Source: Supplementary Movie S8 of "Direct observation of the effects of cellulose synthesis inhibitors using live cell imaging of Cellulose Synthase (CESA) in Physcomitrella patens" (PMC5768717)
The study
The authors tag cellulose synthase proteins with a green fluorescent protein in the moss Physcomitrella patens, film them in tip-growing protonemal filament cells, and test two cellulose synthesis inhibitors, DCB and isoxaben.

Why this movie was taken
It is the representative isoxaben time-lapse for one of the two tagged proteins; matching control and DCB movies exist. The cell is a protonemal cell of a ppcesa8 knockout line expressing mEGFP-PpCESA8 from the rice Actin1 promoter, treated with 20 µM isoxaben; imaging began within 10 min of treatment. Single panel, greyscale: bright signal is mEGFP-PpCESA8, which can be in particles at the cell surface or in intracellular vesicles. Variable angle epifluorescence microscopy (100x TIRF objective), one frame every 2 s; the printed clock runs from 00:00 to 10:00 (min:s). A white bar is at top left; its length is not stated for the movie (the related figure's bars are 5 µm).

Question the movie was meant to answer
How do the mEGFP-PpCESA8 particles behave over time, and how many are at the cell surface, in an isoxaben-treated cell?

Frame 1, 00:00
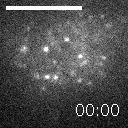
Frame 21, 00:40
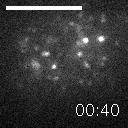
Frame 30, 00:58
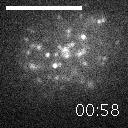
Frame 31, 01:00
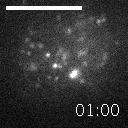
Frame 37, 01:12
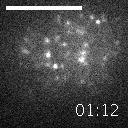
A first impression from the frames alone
PpCESA8 sites persist but stand still while compartment traffic continues. Seen: sites such as the lower particle, upper-left body and settled body keep their places for minutes while large PpCESA8-rich bodies come and go throughout, with no general clearance. The earlier tracking gave about 0.002-0.02 µm/min for long-lived particles, against about 0.28 µm/min in the matching control. Known: in Arabidopsis isoxaben removes CESA from the plasma membrane into small compartments. Inference: in this moss cell isoxaben may stop movement of PpCESA8 without removing it, a DCB-like arrest, unless the still particles are themselves such compartments held beneath the membrane.

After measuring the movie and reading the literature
Moss cellulose synthase particles stall but stay put
In one isoxaben-treated moss cell, most tagged cellulose synthase spots near the surface almost stop gliding and many stay in place for minutes, which is the result the source paper itself reports.

Cellulose synthase complexes normally glide through the plasma membrane as they spin cellulose. The first reader saw that in an isoxaben-treated moss cell the PpCESA8 spots keep their places for minutes while larger bodies come and go, and suggested a DCB-like arrest without removal.

What could not be tested comes first: there is no membrane marker, depth scan, longer treatment or washout, so whether the still spots lie in the membrane is unproven, and I could track only one isoxaben cell.

The stalling is real. In that cell 27 of 36 tracks move below 100 nm/min, against 66 of 81 under DCB and 14 of 169 in the solvent control. A second test that needs no tracker asks whether a site is still occupied: after two minutes 63 of 94 in isoxaben, 87 of 175 in DCB and 24 of 322 in control, the last near chance. Synthetic gliders at the normal speed were recovered 59 times of 60. Drift is about 30 nm/min and accounts for much of the remaining motion. The named sites move 17-53 nm/min, so the quoted 2-20 was too low.

Spot number shows no general fall over ten minutes, though sites do turn over: about half are lost by four minutes and 18 tracks begin on empty sites. Traffic of large bodies is visible but my counter for it failed.

"DCB-like" holds for speed only: isoxaben sites outlast DCB ones (36/67 versus 30/131 at four minutes). The other isoxaben movie, of CESA5, was too crowded to decide. Stalled surface complexes remain the best reading. Compartments beneath the membrane, as in isoxaben-treated Arabidopsis, are not excluded; the "settled" site is broader than most.

This is the paper's own headline. Figure 5d plots CESA8 at 253, 47 and 42 nm/min for control, DCB and isoxaben, and Figure 4d shows the same for CESA5; the abstract states reduced movement without a density change, and the text draws the Arabidopsis contrast. Figure 2 shows gliding in untreated cells and Figure 3 intact isoxaben tips.

One loose end: printed CESA8 density under isoxaben is a third of control (Welch p=0.029, uncorrected, one of three comparisons). The method undercounts, and this cell is no sparser than its control. It is a reason to recount, not a finding.

Conclusion: a real stall, already in the source paper; its place in the membrane is inferred.

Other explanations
1. Some or most still spots are small CESA compartments under the membrane; about 20%, not excluded. For: isoxaben-treated Arabidopsis accumulates CESA in static or erratically moving SmaCC/MASC; the settled site is broad. Against: most widths overlap control spots; no fall in count.
2. Sick or unresponsive cell; about 4%. Against: bodies still move (by eye); in the paper 0/15 isoxaben tips rupture (Fig. 3) and growth is 0.222 vs 0.244 µm/min, but those are other, wild-type cells.
3. Drift or tracking artefact; about 1%. Against: drift ~30 nm/min, 59/60 gliders recovered.
4. Clearance before filming or slower than 10 min; overlaps with the above, not testable here: imaging began within 10 min of treatment, and the printed density is lower (see novel_case).

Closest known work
PMC5768717 (opened): identical finding, same movie. Nothing in the core observation is left as new.
PMC3557698 (opened at passages), review: in Arabidopsis isoxaben clears CESA from the membrane into SmaCC/MASC (imaging >20 min); DCB stops it in the membrane. Same drugs; different isoxaben outcome, and a later time.
PMC5678151 (opened at passages), Brachypodium: DCB slows CESA by about 50%; no isoxaben imaging in the passages read.
PMC11641006 (opened at passages): moss lacking CESAs makes normal protonemal filaments; isoxaben inhibits CESAs, not CSLDs. Bears on growth, not on this particle behaviour.

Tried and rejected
Frame shuffling failed as a null for still sites, which link in any order (49 shuffled vs 36 real tracks in S8); replaced by the site-occupancy test with offset chance level. A first injection test (2 to 12 tracks at 200-330 nm/min) did not match gliders one by one; replaced by a check. Image-correlation decay separates CESA8 drug from control (0.49 and 0.45 vs 0.08 at 160 s) but not CESA5 (0.64 vs 0.59), where fixed bright structures probably dominate. Body counter saturated. Brightness trends dropped because of per-frame rescaling. CESA5 control tracking gave 159 nm/min vs the paper's 262: crowding, unreliable. My S2 median (438 nm/min for tracks >=2 min) exceeds the paper's mean, with drift or scale unresolved. Mann-Whitney p values treat tracks of one cell as independent and are not relied on.

